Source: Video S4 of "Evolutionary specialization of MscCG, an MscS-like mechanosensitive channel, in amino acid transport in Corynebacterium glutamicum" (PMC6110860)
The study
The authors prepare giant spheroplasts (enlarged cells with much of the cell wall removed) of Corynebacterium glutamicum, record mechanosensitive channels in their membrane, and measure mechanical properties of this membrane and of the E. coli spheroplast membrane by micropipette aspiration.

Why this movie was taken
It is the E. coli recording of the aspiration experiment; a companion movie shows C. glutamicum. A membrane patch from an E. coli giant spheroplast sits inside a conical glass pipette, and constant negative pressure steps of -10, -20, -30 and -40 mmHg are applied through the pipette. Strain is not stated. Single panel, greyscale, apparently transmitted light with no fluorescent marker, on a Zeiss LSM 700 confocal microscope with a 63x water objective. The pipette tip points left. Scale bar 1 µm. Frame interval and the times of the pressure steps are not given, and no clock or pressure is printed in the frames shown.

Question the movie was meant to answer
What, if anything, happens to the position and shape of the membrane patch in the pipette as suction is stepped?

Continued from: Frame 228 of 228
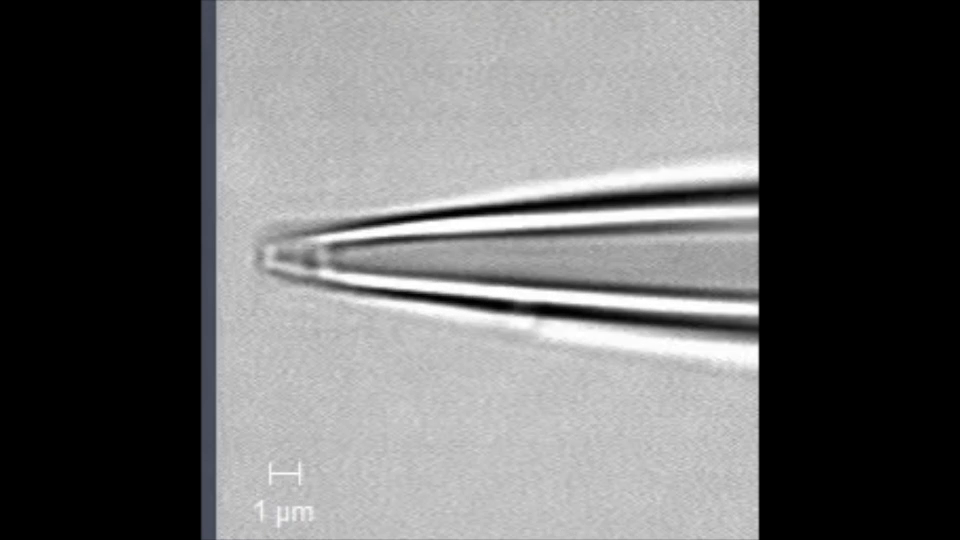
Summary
An E. coli spheroplast patch spans the pipette lumen, sealed to the glass at its rim. Suction raises membrane tension according to pressure and curvature, and the patch can respond by stretching, giving up slack or shifting its rim. In living cells, such tension opens MscS and MscL during osmotic downshock; gating is invisible here.

At first the patch is flat, its inner face about 2.5 µm behind the mouth. At frame 20 it jumps about 0.25 µm inward within one recorded image and holds there. Its centre then eases a little deeper, to about 2.95 µm near frames 120-129, and the face bows inward by about 0.06 µm after the jump and roughly 0.12 to 0.2 µm later. It settles near 2.85-2.9 µm until frame 209. At frame 211 it snaps back by about 0.3 µm, flattens and stays within about 0.05 µm of its starting place to frame 228. These jumps probably mark suction going on and off. There is no visible rupture or tether.

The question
The patch does respond to suction, but modestly and reversibly. Position: the inner face moves about 0.25 µm inward at once (frame 20), reaches about 0.4 µm at most, and returns (frame 211). Shape: a flat patch (1) becomes a shallow inward dome (67, 110, 151, 181) and flattens again (228). Both jumps leave the mouth and the dark material on the tip side in place, so neither is drift or focus.

The answer is partial. Only one inward and one outward jump stand out. The -10, -20, -30 and -40 mmHg steps cannot be assigned to frames, because the smaller changes between the jumps (0.1 µm or less) are close to the scatter and mixed with focus. The suction was probably not returned to zero between steps. In the companion recording, the C. glutamicum patch shows the same pattern, but jumps about 2.3 µm and ends about 0.3 to 0.5 µm deeper than it began. That contrast agrees with the report that the C. glutamicum spheroplast membrane is much softer than that of E. coli (PMC7835871). Still, these are single patches in different pipettes, and displacement alone does not separate stiffness from adhesion.

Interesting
First, most of the movement comes in the first jump, with little added later. A pinned, flat bilayer of ordinary stiffness should bow only about 0.05 µm at -10 mmHg, so slack or a shift of the rim probably contributes to that jump. I am confident of the jump, less so of its cause. Finer steps from zero, with a membrane dye, would show whether the first few mmHg remove slack.

Second, recovery is nearly complete in one image, although the band had also appeared to shift by 0.1 to 0.2 µm at the walls. Either the rim moves reversibly, with adhesion drawing it back, or the contact stays fixed and only the nearby membrane moves. Confidence in the wall shift is moderate because of blur there. Labelling the adhered collar, or coating the glass to weaken adhesion, would separate these.

Third, the dark material on the tip side stays put while the membrane moves away and back. It may be envelope or cytoplasmic remnant attached to the glass more than to the patch; its identity is unknown. Labelling lipid, outer membrane and peptidoglycan would test whether it supplies membrane or restrains the patch.

